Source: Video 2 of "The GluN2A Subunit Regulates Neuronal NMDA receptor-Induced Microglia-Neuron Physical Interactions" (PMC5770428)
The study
The authors use two-photon imaging of acute mouse brain slices to study how microglia, the resident immune cells of the brain, behave when neuronal NMDA-type glutamate receptors are activated, and what controls that behaviour.

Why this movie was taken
It compares slices from two ages. Hippocampal slices (CA1, according to the matching figure) come from CX3CR1-GFP/+ mice, in which microglia express GFP (green); neurons are not labelled. Left panel: postnatal day 7 (P7). Right panel: one month old (1 Mth). NMDA (30 µM) is added to the bath after a baseline period; the word NMDA appears on the frames during treatment. Frames are maximum projections of z-stacks. The printed clock runs from 00:00 to 00:25 over 26 frames, apparently about 1 min apart; the supplement instead states 5 min before plus 15 min during NMDA, 20 min in total, so the exact timing is uncertain. Scale bar 25 µm.

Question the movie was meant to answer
What, if anything, do microglia and their processes do before and during NMDA, and how do the two ages compare?

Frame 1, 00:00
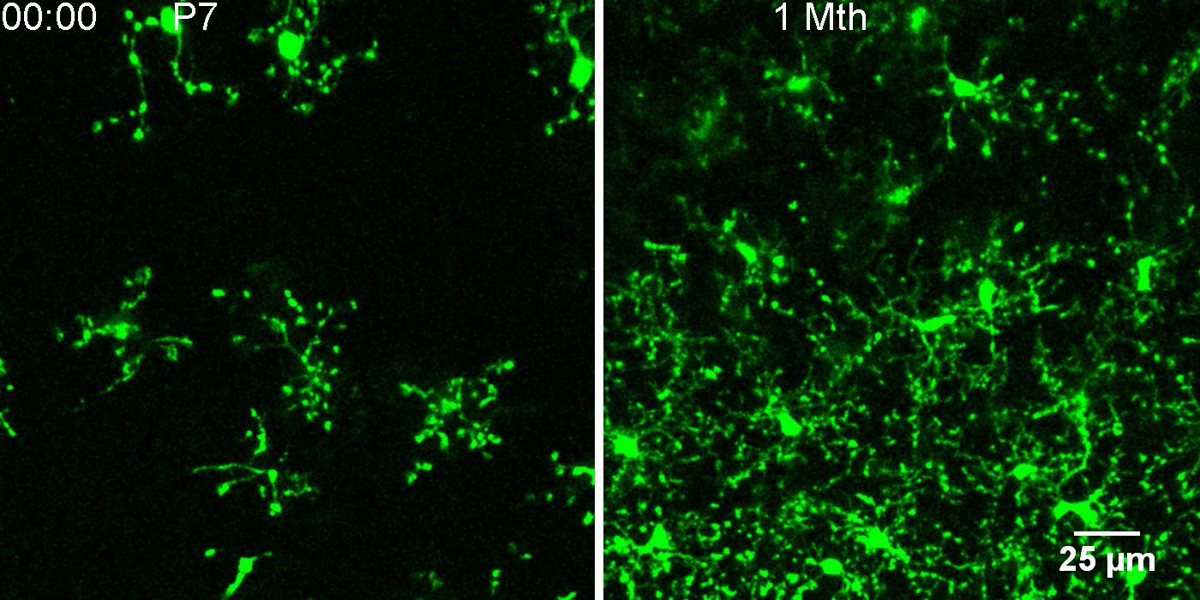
Microglia tile the hippocampus, each soma sending out branched processes that, in living brain, extend and retract continually to sample synapses and extracellular fluid. The cells carry GFP under the Cx3cr1 promoter, so the signal fills their cytoplasm and reports shape and position, not calcium or receptor activity; the neurons between them are present but unlabelled. NMDA in the bath will open receptors mainly on neurons, letting in calcium and sodium. Microglia themselves are generally thought to respond little to NMDA directly, so any change in their processes would probably be relayed by a neuronal signal, with ATP or ADP acting on P2Y12 receptors a good candidate.

Before the drug, the two ages differ in their surveillance network. At P7 the microglia are sparse, with short, knobby processes ending in bulbous tips and wide territories left unoccupied, consistent with a population still colonising and maturing. At one month, somata are more numerous and fine arbors nearly fill the lower part of the field, while the upper part is thinner, perhaps reflecting a different hippocampal layer or depth in the slice. Many processes look like detached dots, probably thin segments too dim to resolve. Most cells at both ages remain branched rather than rounded, so there is no sign of overt amoeboid activation. One frame cannot show motility.

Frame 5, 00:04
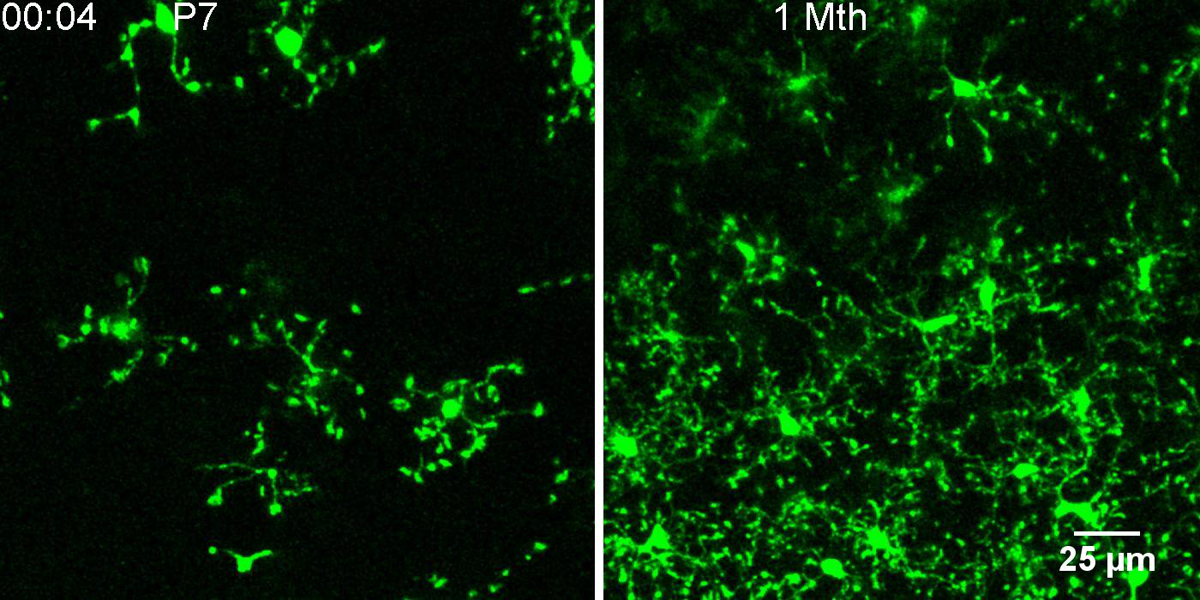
Even without the drug, the microglia are already surveying: no NMDA label has appeared, so this is baseline motility, probably driven by local actin assembly and disassembly in the processes. At P7, extension and withdrawal occur together. The rightmost complete cell pushes out a bulb-tipped branch to about 30 µm from its soma and keeps it, while a thin process from a cell beyond the field advances inward by several micrometres per minute. Meanwhile the lowest cell withdraws its downward process and spreads two short side arms. The branches head in different directions, which argues against a common attractant. Some of this growth may be processes entering the imaged depth, since one soma also brightens.

At one month, somata hold their places while fine tips reshuffle and at least one short branch fades, leaving overall coverage much the same. P7 rearrangements look larger per process, though the dense older arbor may hide similar movements. Any NMDA effect must exceed this ongoing turnover.

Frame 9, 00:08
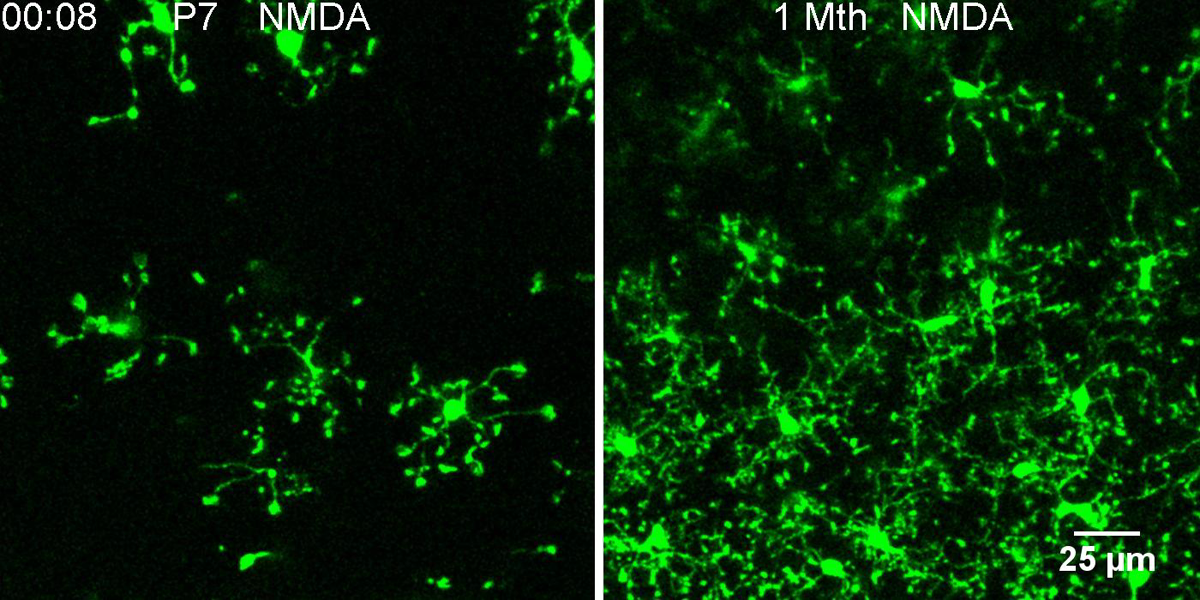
NMDA is now on, its label appearing at 00:06, and the one-month microglia begin a small net gain almost at once. The share of the field filled by GFP-bearing cytoplasm, steady at 17-18% before the drug, reaches about 19% by 00:08, and about half of the regions in the field rise above their baseline range while almost none fall. The gain is clearest inside the dense network, for example around its well-focused central cell; the sparse zone has hardly changed. Somata stay put. Early on, processes are lost more slowly while new ones appear at nearly the old rate, so NMDA may first favour keeping branches rather than speeding growth.

At P7 gains and losses still balance. The rightmost complete cell pushes its bulb-tipped branch about 4 µm further by 00:06, then stalls, and the left cell's fine process becomes more continuous without reaching further. The process from beyond the field draws back about 5 µm. The lowest cell loses its side arms and becomes comma-shaped, a withdrawal already under way before the label.

The short lag would fit neurons being activated first and then probably releasing a signal such as ATP. In slices from mice 3 to 5 weeks old, glutamate-evoked convergence of microglial processes needs NMDA receptors and microglial P2Y12 (PMC5237828).

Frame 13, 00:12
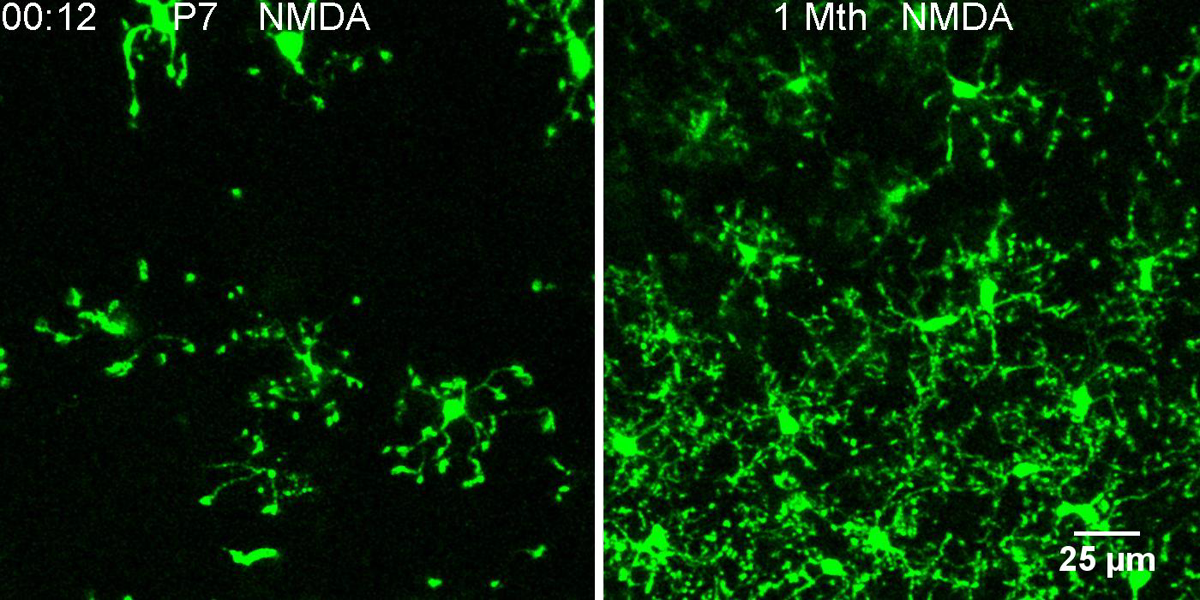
By six minutes into NMDA the two ages have diverged: the one-month microglia show a spreading net outgrowth, while P7 cells keep exploring without a net gain. The older cells' cytoplasm now fills about 21% of the field, nearly a fifth more than before the drug, and most regions have gained. Short tips multiply around the upper-left cell of the dense network and around its central cell, whose well-focused soma is unchanged, so new process area rather than focus accounts for that gain. Fine tips also start to appear in the sparse zone. Somata stay put. Some branches still fade, including a long one near the right edge, so turnover continues beneath the outgrowth. A diffusible signal from NMDA-activated neurons, probably ATP, could produce it.

At P7, an upper cell withdraws a roughly 15 µm side arm within two minutes while the same process advances about 8 µm straight down, then partly recoils, suggesting that one tip is redirected. The central cell extends a beaded process about 5 µm, and the lowest comma-shaped profile re-elongates. The corner cell's soma itself creeps about 2 µm, continuing a slow movement that began before NMDA, so some young microglia appear to migrate as well as survey. These opposing moves resemble baseline behaviour.

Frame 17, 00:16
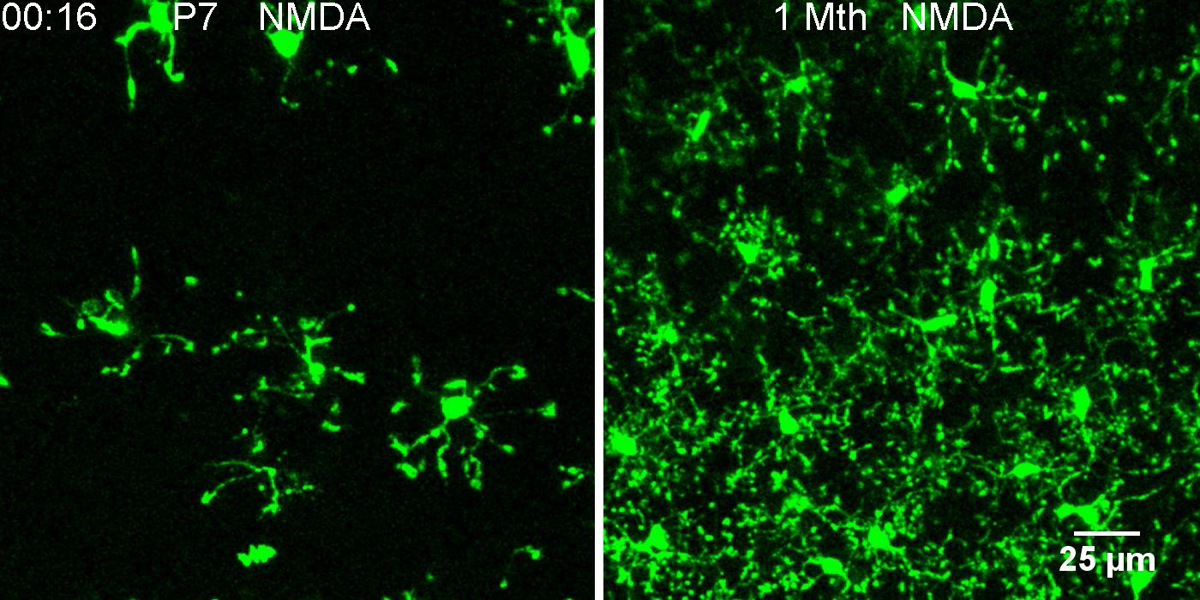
About ten minutes into NMDA, the one-month microglia have clear net outgrowth, their cytoplasm filling about 22% of the field, and the gain now shifts toward the sparse zone while the lowest part of the dense network nearly levels off. The upper-left cell of the dense network surrounds its soma with a halo of short, bulb-tipped processes, evident by 00:14 and fuller by 00:16. The upper cell left of the topmost bright one sends a beaded branch downward, while that bright cell keeps the two downward branches it already had. Somata hold their positions, so this is process remodelling rather than migration. NMDA-activated neurons probably release ATP that drives it through microglial P2Y12, though neither molecule is visible. Two faint upper somata brighten strongly over the same minutes, so part of the sparse-zone gain is probably a change in imaged depth; the growth around cells already in focus is firmer evidence.

P7 cells stay highly motile without a shared bias, gains and losses remaining nearly equal. The left cell raises a process about 6 µm, while one at the right edge withdraws roughly 9 µm. The rightmost complete cell rearranges its lower branches but keeps a similar reach, and the lowest profile shortens and becomes lobed. This still resembles baseline exploration, although a modest response cannot be excluded.

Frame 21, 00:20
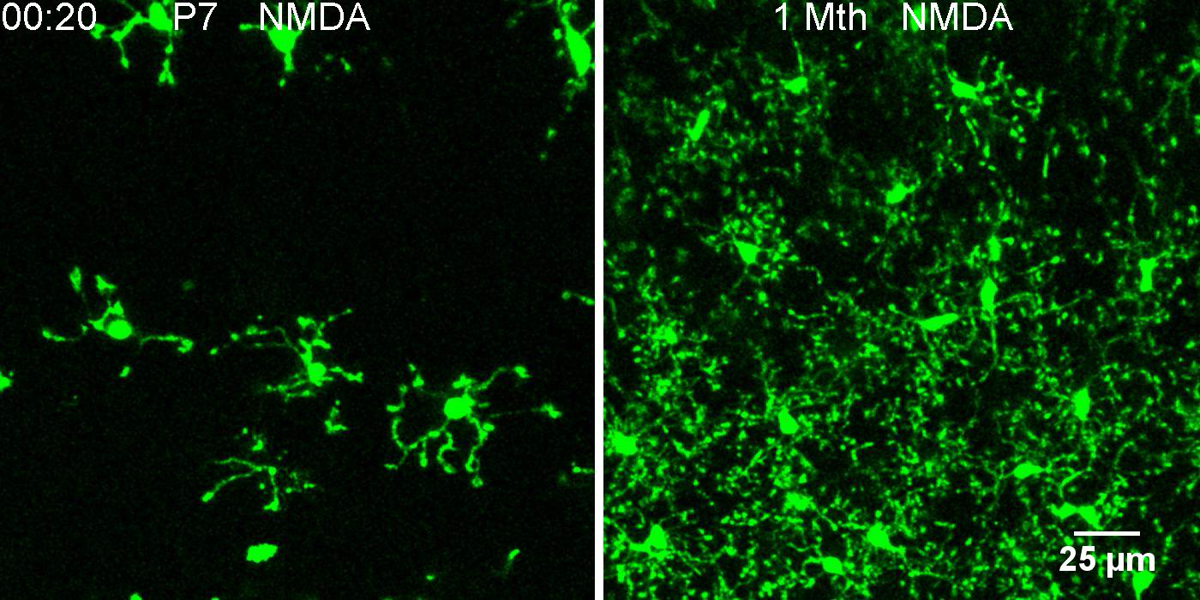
About fourteen minutes into NMDA, the one-month microglia are still adding processes, filling about 24% of the field, mostly in the sparse zone, whose uppermost part now holds about twice its pre-drug signal. Fine tips spread there and thin elongated processes appear near its right side. Turnover goes on inside the growth: one upper cell loses much of the beaded downward branch it made by 00:16, while the brighter cell beside it swaps its long downward branches for others nearer its soma and gains process area overall. The upper-left cell's halo loosens but persists. Continued NMDA drive on neurons could sustain such a response through ATP release, though a focal change may add some tips.

P7 cells still rearrange without a shared bias, but their turnover begins to slow. The left cell withdraws its upright process by about 15 µm within two minutes and loses most of a lower branch, then raises a bulbous tip about 8 µm elsewhere. Its looped endings, which resemble engulfing cups but show no cargo, collapse into compact bulbs. An upper cell steadily retracts one branch by about 15 µm, while its neighbouring branch forks. Young microglia therefore show no sign of the growing network seen in the older slice.

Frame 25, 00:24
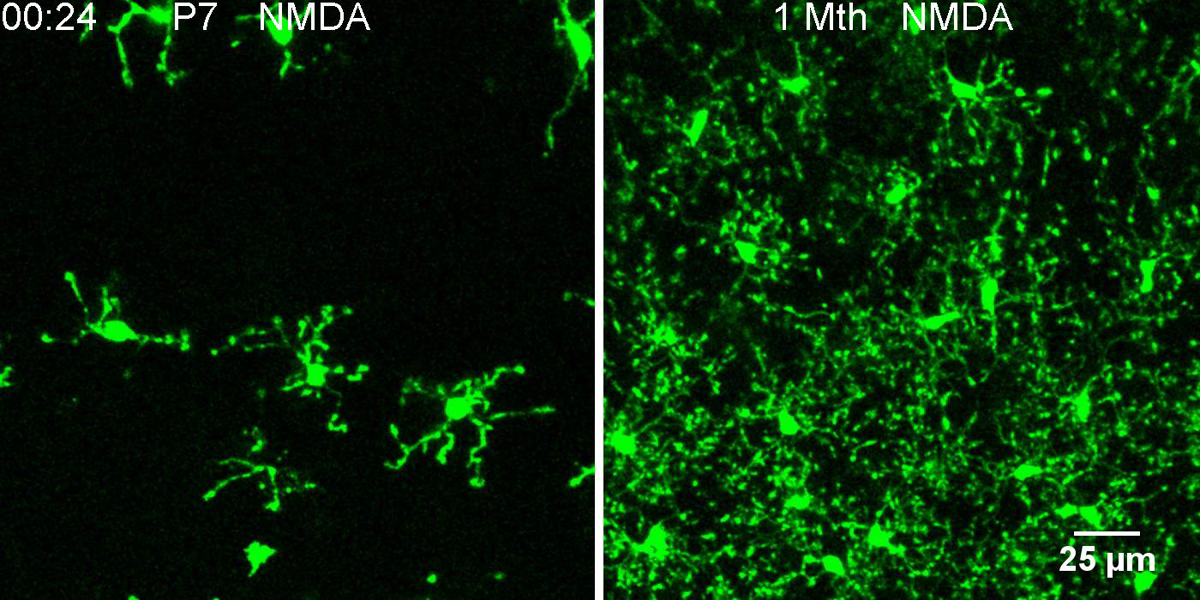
About eighteen minutes into NMDA, the one-month microglia hold their outgrowth while still remodelling it, total coverage levelling off near 24% of the field as gains and losses of process area come back into balance. The cell at the top right adds fine downward branches beside those it had kept. The upper central cell gains a fuller crown of bulbous tips, and the upper-left cell keeps its halo. Several beaded processes in the sparse zone run roughly parallel, perhaps guided by unlabelled dendrites. One thin process at the right swells by 00:22 and rounds into a compact bulb about 5 µm wide. Somata stay put, so this remains process motility, consistent with continuing neuronal ATP release, which is not visible here.

P7 cells show no net extension, and their process turnover is now about a third lower than before the drug, for a reason the movie does not show. An upper cell re-extends by about 8 µm the branch it had retracted, and the corner cell's beaded process becomes continuous without advancing much while its soma creeps another 2 µm or so away. The rightmost complete cell loses its left-hand loops and straightens a lower branch.

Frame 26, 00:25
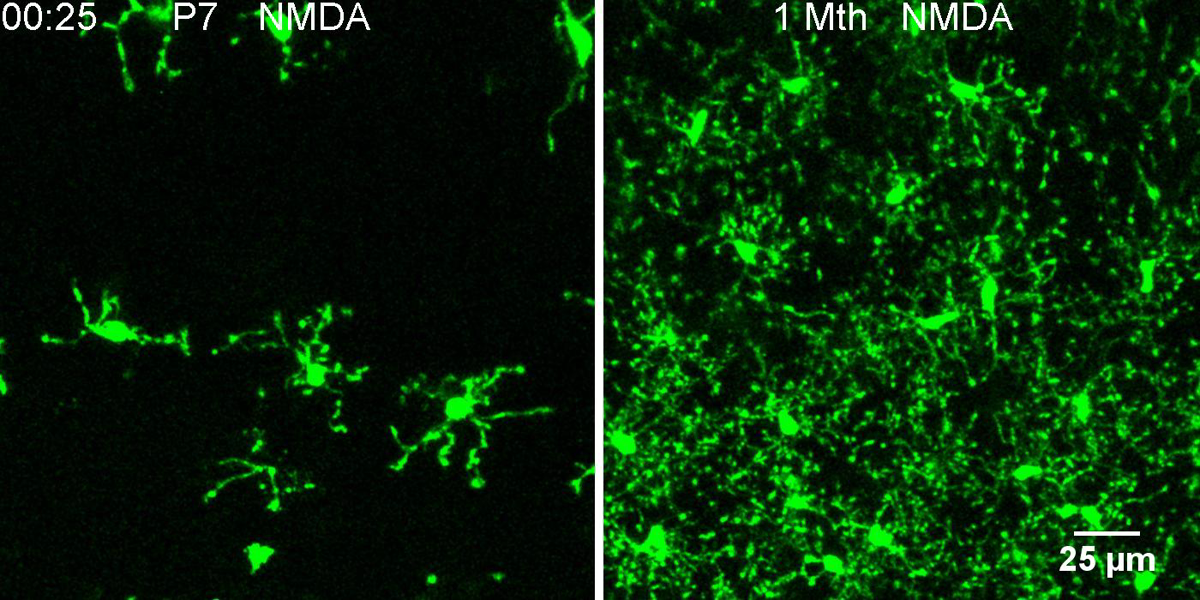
In this last minute the one-month microglia keep their expanded network, with coverage unchanged near 24% of the field against 17-18% before NMDA, while individual tips go on turning over. The upper central cell compacts the looped part of its crown but shows a short new process above its soma. An elongated cell at the top of the dense arbor makes its short upward branch more continuous, and the upper-left cell's halo persists. With no collective withdrawal, the older cells' response has reached a plateau rather than ending as a brief burst, as expected if NMDA-driven neurons keep supplying a signal, probably ATP. Some beaded processes in the sparse zone blur, so a small focal shift may contribute.

P7 cells show no shared outgrowth and are quieter than at the start: the left cell's upright process draws back a few micrometres while most other branches hold their reach.

Overall, the movie suggests that NMDA biases mature microglia toward extension, whereas P7 cells mainly continue surveillance at a falling rate. Whether the young neurons release less signal or the young microglia sense it less cannot be told here, and without washout, reversibility is untested.

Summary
Microglia survey the hippocampus by extending and retracting actin-driven processes, usually from somata that stay put. Neuronal activity can bias that motility, probably through released ATP acting on P2Y12, though this movie shows only microglial shape. Before NMDA (00:00-00:05), P7 cells were sparse, with bulb-tipped branches growing and withdrawing in different directions. One-month cells formed a dense network whose tips reshuffled while coverage stayed at 17-18% of the field. The NMDA label appeared at 00:06, and the older network began a small net gain at once, reaching 19% by 00:08, 21% by 00:12, 22% by 00:16 and a plateau near 24% from 00:21. The dense network gained first; the sparse zone followed, mostly after 00:12, and a halo of short processes formed around one soma by 00:14-00:16. P7 cells kept remodelling, sometimes by 15 µm within minutes, but showed no shared outgrowth, and their turnover fell by about a third after 00:16. One-month somata held their positions, so their change was in processes. Some P7 somata crept slowly, one by about 11 µm over the movie.

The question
The movie answers partly. Microglia of both ages move their processes before NMDA (00:00-00:04). During NMDA, one-month cells gain processes overall, by about a third in area, seen by comparing 00:05 with 00:08, 00:16 and 00:25. P7 cells extend and retract without a net gain over the same frames, so any extension response is weak or absent. A companion movie with glutamate instead of NMDA shows the same contrast, with a large gain at one month and a small one at P7. The comparison is limited to one field per age, without a vehicle control, antagonist or washout in this movie. Several older somata in the sparse zone brighten between 00:10 and 00:16, so a depth change probably supplies some of the gain there; growth around cells already in focus is firmer. The movie cannot show whether young neurons signal less or young microglia sense less, and the exact timing is uncertain.

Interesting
1. P7 arbors simplify and quieten: by 00:20-00:25 the left and central cells have fewer scattered bulbs and more continuous branches, and process turnover is about a third below baseline. This could be an atypical NMDA response, slow decline of the slice or a focal change; confidence is moderate for the slowing and low for its cause. Tracing complete arbors in three dimensions, with vehicle controls, would separate these.

2. In the older slice, early net gain comes with slower loss of processes as much as with new ones, and the dense network responds before the sparse zone, where many tips lie in roughly parallel rows (00:20-00:25). The layers may differ in signal release or in how far processes must travel, and dendrites could guide them. Confidence is moderate for the order and low for guidance. Labelled dendrites imaged with an extracellular ATP sensor would test both, and P2Y12 block would test the receptor.

3. Some young somata move: the upper corner cell travels steadily from before the drug, while a cell junction near the centre of the field stays fixed, so this is not whole-slice drift. It is probably migration of a colonising cell, though local tissue distortion is possible. The lowest P7 profile also goes from elongated (00:00) to comma-shaped (00:08), elongated (00:12), lobed (00:16) and compact (00:20), then puts out a short point (00:23-00:25), which favours a live, motile cell over simple rounding up. Deeper stacks with a nuclear label would settle both.

